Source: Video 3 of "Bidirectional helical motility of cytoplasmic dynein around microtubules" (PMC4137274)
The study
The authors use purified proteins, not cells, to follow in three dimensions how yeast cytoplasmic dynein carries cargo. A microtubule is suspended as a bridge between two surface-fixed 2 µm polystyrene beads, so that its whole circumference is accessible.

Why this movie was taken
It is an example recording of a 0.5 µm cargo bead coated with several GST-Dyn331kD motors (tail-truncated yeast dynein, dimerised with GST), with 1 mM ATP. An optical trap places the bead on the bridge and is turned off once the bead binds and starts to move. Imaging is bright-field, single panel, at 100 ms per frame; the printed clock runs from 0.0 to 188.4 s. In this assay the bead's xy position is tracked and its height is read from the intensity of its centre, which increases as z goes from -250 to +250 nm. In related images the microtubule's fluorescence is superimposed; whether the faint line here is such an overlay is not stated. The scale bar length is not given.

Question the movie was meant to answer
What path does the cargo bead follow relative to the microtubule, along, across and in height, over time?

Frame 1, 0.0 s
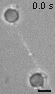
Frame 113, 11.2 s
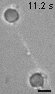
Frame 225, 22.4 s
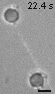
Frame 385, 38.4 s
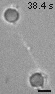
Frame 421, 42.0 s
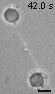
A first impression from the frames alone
The dynein team takes its cargo round the whole microtubule, with every completed turn in the same (right-handed) sense. Seen: bright right-to-left crossings at about 7-9, 40-42, 71-87 and 131-144 s alternate with losses of the bright spot on the left flank and returns on the right at about 29-35, 53-63 and 100-106 s. Dark spots near the axis accompany the first two passages clearly and the third weakly. Established: in this assay bead-centre intensity falls with height, so the bright crossings are over the top and the dark ones underneath. Inference: about three same-sense turns. The sense is right-handed by comparison with companion recordings described in the notes, where the same motor also gives left-handed motion. Random angular wandering should yield some completed turns the other way, so this bead seems to keep a bias that the motor type alone does not fix. It may be set by how motors sit on the bead.

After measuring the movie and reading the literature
Dynein bead circles its track, as published
A plastic bead pulled by several dynein motors makes three full turns around its microtubule, all right-handed but with small back-swings, which the source paper's caption and text already report.

Two limits come first. What fixes the turning sense cannot be tested here, because there is one bead on one filament. And a test for a persistent bias within this bead did not reach significance.

The movie shows a half-micrometre bead hauled along a suspended microtubule by several dynein dimers. The first reader proposed that it circles the filament, every completed turn in the same right-handed sense.

Measured against a bead-free background, 3 of 3 completed turns do share a sense. The bead crosses from right to left while bright at about 7-9, 41, 75-84 and 134-145 s. Between these it vanishes on the left and reappears on the right, at about 30-35, 52-64 and 100-106 s. In the first two gaps a dark spot sits near the axis, well beyond an off-track control; in the third it is barely detectable, so that passage underneath rests mainly on the change of side.

The path is not steady. Forward against backward side changes number 7 to 1, 10 to 3 or 12 to 6, from strict to loose thresholds, with sign-test values of about 0.07, 0.09 and 0.24. On its own this bead does not exclude unbiased wandering.

The sense itself is firmer, because companion movies calibrate it. Kinesin, which follows a left-handed lattice, crosses left-to-right when bright (2 of 2 runs), and the same dynein construct in Video 2 does so in 14 of 14. Monomers in Video 5 go right-to-left in 7 of 8, as here. Video 4 was mostly unclear, as were most dark runs. The reader's premise that brightness falls with height is wrong; the calibration curve rises.

None of this is new. The movie's caption says right-handed rotations. The paper reports both senses for this motor, a switch in 4 of 67 rotations, a 75% left-handed preference for this construct, and a model in which the arrangement of bound motors decides the sense until motors exchange. Figure 2B plots a right-handed trace with a similar order of passages; it may be this bead, but the time scale differs and an overlay agreed for only two turns.

The nearest later paper opened finds axonemal dynein beads right-handed in 32 of 32 and attributes cytoplasmic dynein's two senses to small motor numbers. What would be new, handedness belonging to the bead's own motor layout, remains untested; it needs one bead moved across several filaments. A short search found no such experiment.

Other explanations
1. Unbiased angular wandering that happened to give three same-sense turns. About 20% for this bead considered alone: forward/back counts of 7/1, 10/3 and 12/6 all give p above 0.05, and the authors chose it as a right-handed example. Against, from outside this bead: 14 of 14 same-sense runs in Video 2, and 4 switches in 67 rotations in the paper.
2. Microtubule supertwist: under 1%. The 14-protofilament lattice is left-handed with 6400 nm pitch; this is right-handed at about 950 nm, and the paper's taxol result is similar to GMP-CPP.
3. Focus drift or bridge vibration: about 1%. Anchors are steady and brightness changes come in order with side changes.
4. Bias set by motor layout on the bead (reader), by motors bound at the moment (authors) or by the filament: not separable here.

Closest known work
PMC4137274 (source, opened): same motor, assay, sense, switches and model; nothing new is left except a count of back-swings in one bead. PMC9537190 (opened): outer-arm dynein beads on suspended microtubules, right-handed in 32 of 32; differs in being one-directional, and attributes cytoplasmic dynein's two senses to small motor numbers. PMC4569553 (opened): microtubules gliding on mammalian cytoplasmic dynein rotate, read as a one-sided bias; different geometry, handedness not given by its main method. PMC7876049 (opened): MKLP1 kinesin-6 beads, left-handed helices of varying persistence. Four searches found no paper moving one bead between filaments; absence is weak.

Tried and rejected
Statistical bias within this bead: not significant at any threshold. Identity with Fig. 2B by overlay: agrees for two turns, then diverges. Back-swings or flank flicker as a new finding: Figs 2B, 2D and 2-S5 already show such strokes. Handedness from 'bright = top' alone: rejected because the viewing side is not stated; kinesin calibration used. Dark-run direction in the companions as a second calibration: mostly unclear. Duplicate frames and drift: not found.

